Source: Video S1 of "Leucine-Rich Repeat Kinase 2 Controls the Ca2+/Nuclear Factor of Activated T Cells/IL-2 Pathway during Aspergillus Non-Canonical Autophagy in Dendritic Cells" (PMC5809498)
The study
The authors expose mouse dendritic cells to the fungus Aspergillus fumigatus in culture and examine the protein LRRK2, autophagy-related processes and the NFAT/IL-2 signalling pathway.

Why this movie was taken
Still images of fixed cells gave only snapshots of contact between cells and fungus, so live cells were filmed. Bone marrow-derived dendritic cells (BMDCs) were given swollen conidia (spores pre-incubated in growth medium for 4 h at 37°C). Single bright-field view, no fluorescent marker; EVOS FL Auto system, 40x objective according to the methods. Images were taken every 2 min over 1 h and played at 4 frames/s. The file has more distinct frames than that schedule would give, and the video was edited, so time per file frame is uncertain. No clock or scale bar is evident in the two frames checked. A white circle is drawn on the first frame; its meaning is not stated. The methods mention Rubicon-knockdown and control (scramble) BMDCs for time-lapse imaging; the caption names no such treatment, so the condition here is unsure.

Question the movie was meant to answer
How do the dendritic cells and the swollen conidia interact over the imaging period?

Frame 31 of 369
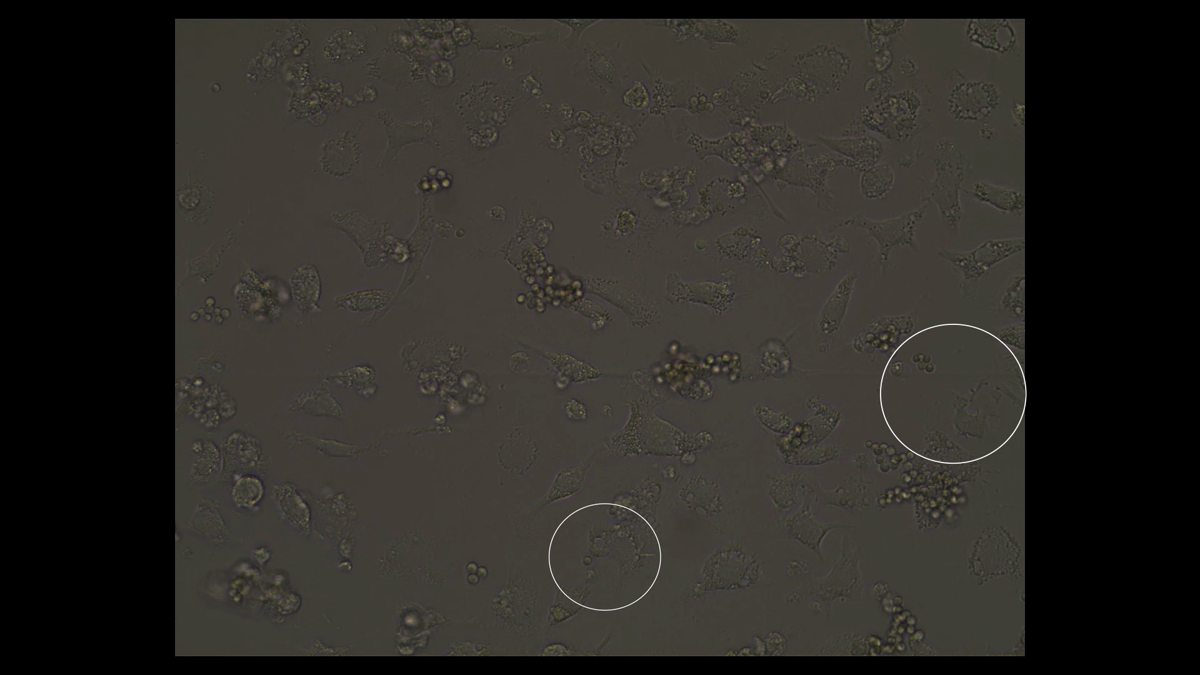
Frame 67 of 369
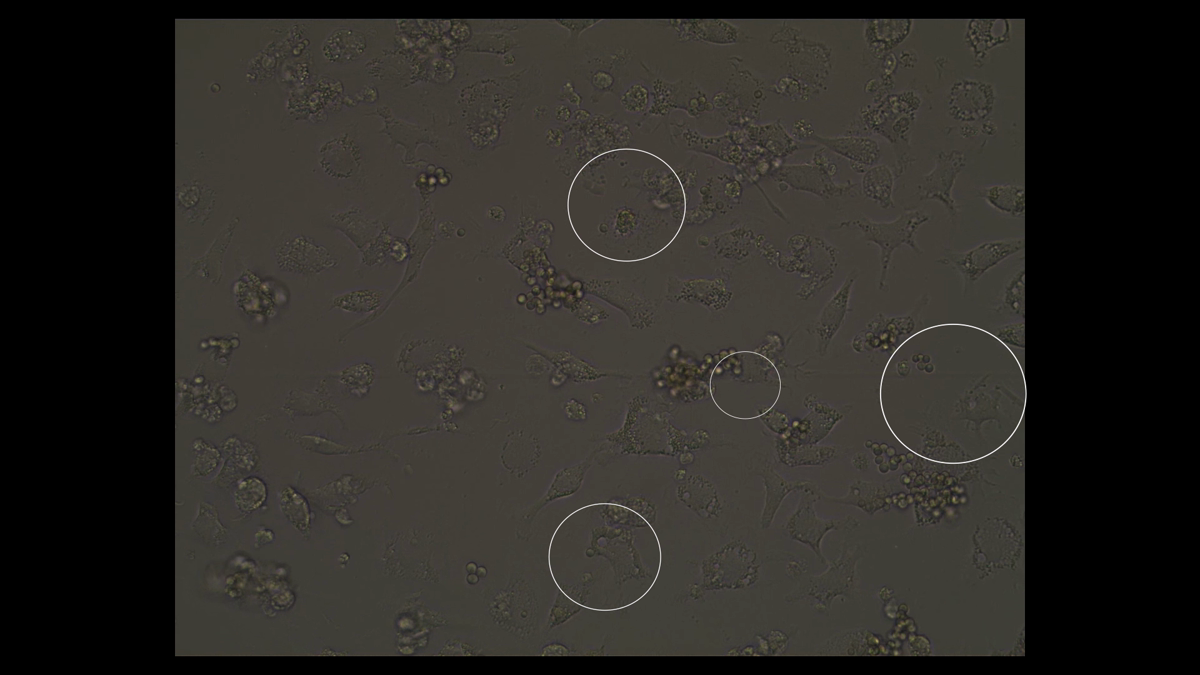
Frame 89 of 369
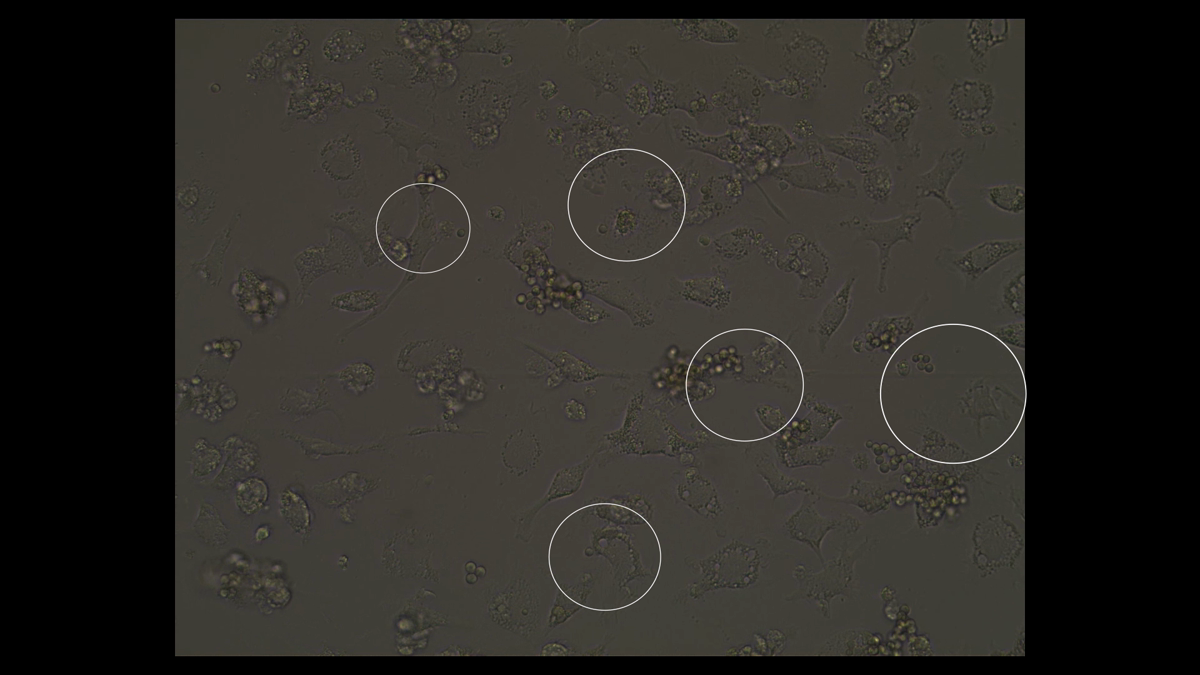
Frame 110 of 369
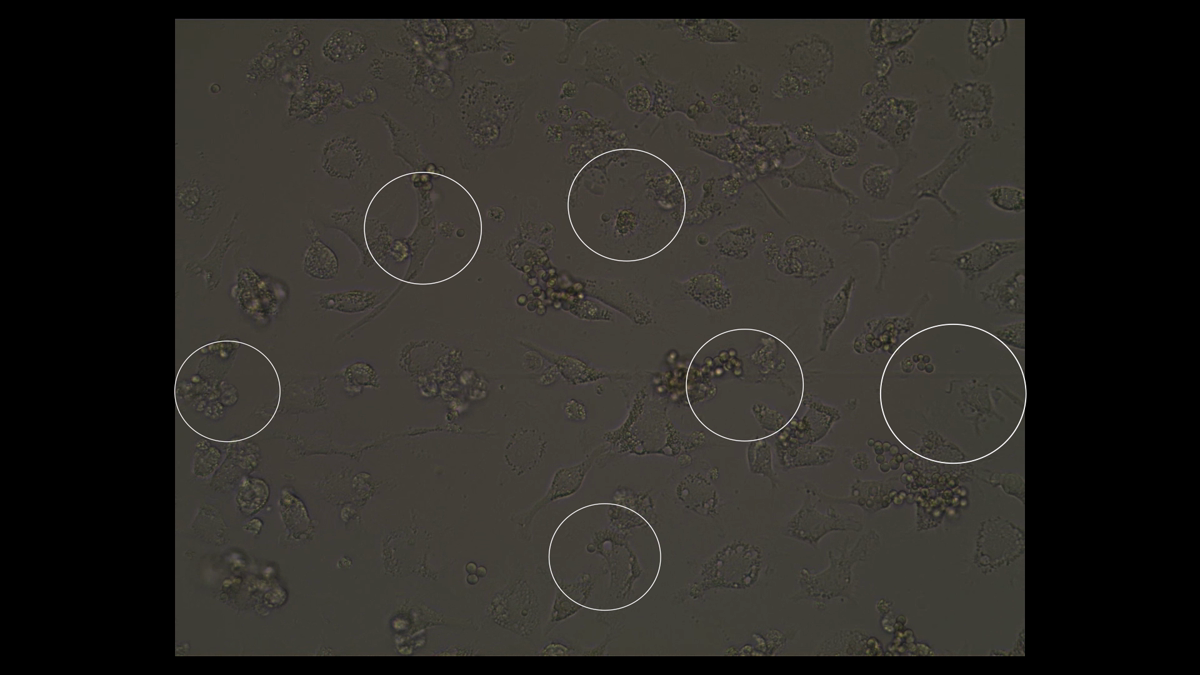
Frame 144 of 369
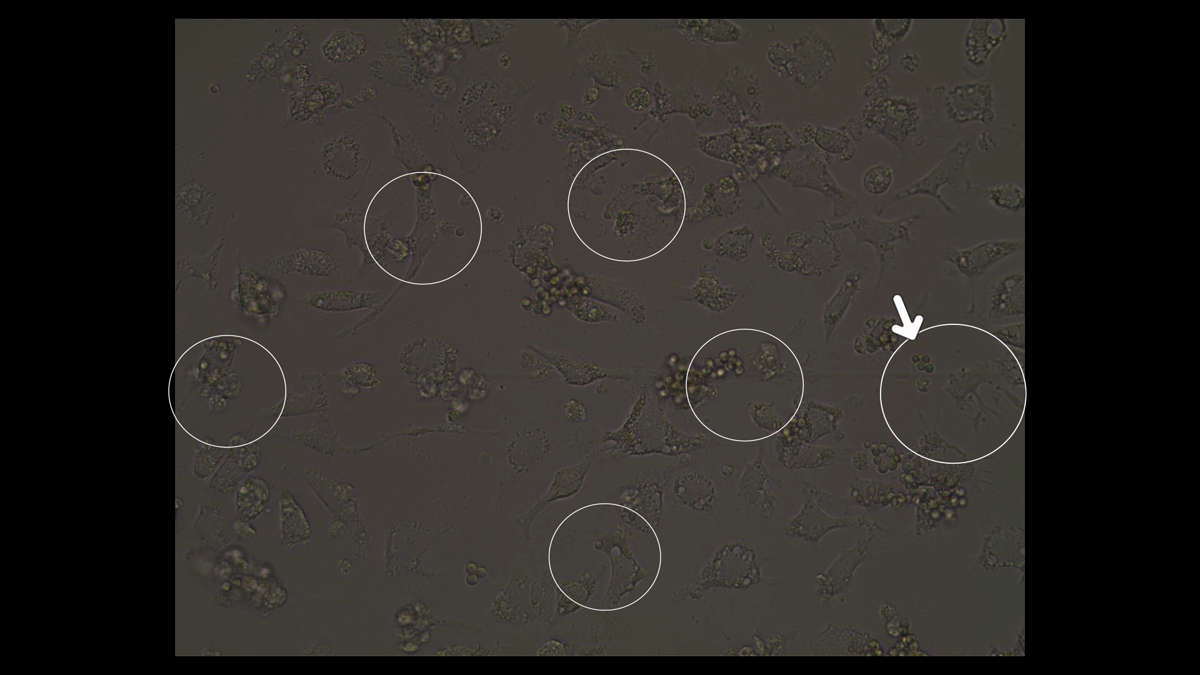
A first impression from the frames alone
Granular body moves round to the cell-facing side of the five spores before all are pulled in together. In the frames, the body closes on one side of the five spores, passes round the group, and by frames 164-174 sits on the side toward the ruffled cell, in line with partly rearranged spores. Between frames 174 and 184 the body and spores shift together toward that cell. The body thus takes up its new position before the visible capture. Inference: it could be a motile intermediary, or a bead of cytoplasm on a membrane strand of the ruffled cell too thin to see, so the cell may have gripped the spores before its visible margin arrived. Drift of a loose body that happens to stick is the plain alternative.

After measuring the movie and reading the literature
Loose granule passes spores before both are caught
In one event, a small grainy body moves round a cluster of five fungal spores and is then dragged with them for one image by an immune cell's advancing edge before they separate; nothing shows that the body helped to catch the spores, but a hidden link was not ruled out.

Does a small granular body act as a go-between when a dendritic cell takes in five Aspergillus spores, or reveal a grip before the cell's edge arrives? This is one event in one movie. The decisive tests, a membrane dye, a nuclear stain and images every few seconds, cannot be run here.

What is seen: about 27 distinct images lie behind 369 frames, and the stage is steady. The body comes from the left, rests beside the spores, and sweeps about 110 degrees round them to the cell-facing side. Between images 14 and 15 body and spores shift by nearly the same vector.

Two parts of the first account fail. The spores stay within 1 px up to image 14, so they are not rearranged beforehand. The body is not taken in with them: the two diverge in the next interval, and the body travels on while the spores stay with the lamella.

Is the passage special? Of five other small granular bodies, three wander and two are immobile. One, C1, swings through 75-90 degrees beside an immobile cell with no spores near. Step sizes overlap: 8.2 px rms for the candidate, 9.4 and 4.7 for the two followed controls. But the candidate is more directed than a random walk (p 0.009), and these two are not (0.38, 0.61). Free diffusion could supply the step size if spores are 3-5 um, not readily the direction. Flow, crawling or a pull must contribute, and I cannot separate them.

The test the first reader asked for, margin against body displacement, gives r = -0.58 over six intervals. The sign is that of a pull, the sample is too small to count as evidence of one, and the lagged value is nil. Averaged images show ruffles but no strand. By eye a ruffle touches the body in image 13; the measured gap depends on threshold. The margin is near both body and spores in image 14, before the pull.

My reading, about 65%: a loose body passed by, and the lamella reached and briefly dragged both. A tether before visible contact (15%) or a self-moving cell or fragment (20%) remain possible. The authors circle this capture and describe it as complete phagocytosis. Dragging of targets by protrusions is described in transfected RBL cells, and conidia handed over between phagocytes elsewhere. What is left as new is a coincidence in one event without a shown function, so interest is low.

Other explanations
1. Membrane bead or tether of the ruffled cell before visible contact: about 15%. For: r = -0.58 (n = 6), directed track, near-equal jump vectors. Against: the approach in images 1-4 is as directed while the visible margin is far away; no strand seen in averaged images, finer strands not excluded; spores stay still.
2. Small self-motile cell or fragment that is not tethered: about 20% as cause of the passage. For: directed track, oval-round changes. Against: no leading edge resolved; tumbling also fits a passive body.
3. Slow local flow instead of crawling (a form of the main explanation): body and C1 steps agree in x (r 0.71) but not in y (0.24), and C2 gives 0.19/0.28; undecided.
4. Ordinary visible ruffle touching the body from image 13: compatible with all the above, about 50%; threshold-dependent.
5. Stage shift or splice: rejected; regional shifts below 0.5 px at the jump.

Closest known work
PMC6032007 (opened at passages), nearest: protrusions of IpLITR 1.1b-expressing RBL-2H3 cells touch beads and pull them to the membrane. Same: target dragged at the cell edge. Differs: transfected cell line, seconds-scale timing, no bystander body.
PMC3791455 (opened at passages): filopodia hold E. coli, lamellipodium lifts them; but it reports no inward pulling by filopodia.
PMC6746390 (opened at passages): neutrophils pass conidia to macrophages by tethered contact; here the body never carries spores.
PMC5508861 (opened, no match for terms).
Left as new: only the co-occurrence of a passing body with the capture, in one event, with no shown function.

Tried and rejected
Corrected from my first report: C1 does not go to the far side of the immobile cell; it moves from its lower right to its upper right. C2 touches a cell in images 1-3, so its surroundings are not wholly free. The automatic rms values of a check (11.5; 6.7-7.9) are replaced by a check (9.4; 4.7). The followed track of A slid onto a neighbour by about image 7, so its numbers (rms 7.1, p 0.002, correlations) are discarded; by eye A moves about 35 px and then stops. B and D give p 0.037 and 0.018 from sub-pixel drift over 1-3 px; not meaningful.
Blob detection failed twice from hole filling, then fixed. Strand search found visible ruffles only. Body seeds were set by hand. The subset p of 0.05 for images 9-14 was chosen after seeing the track. Supplement image not available.

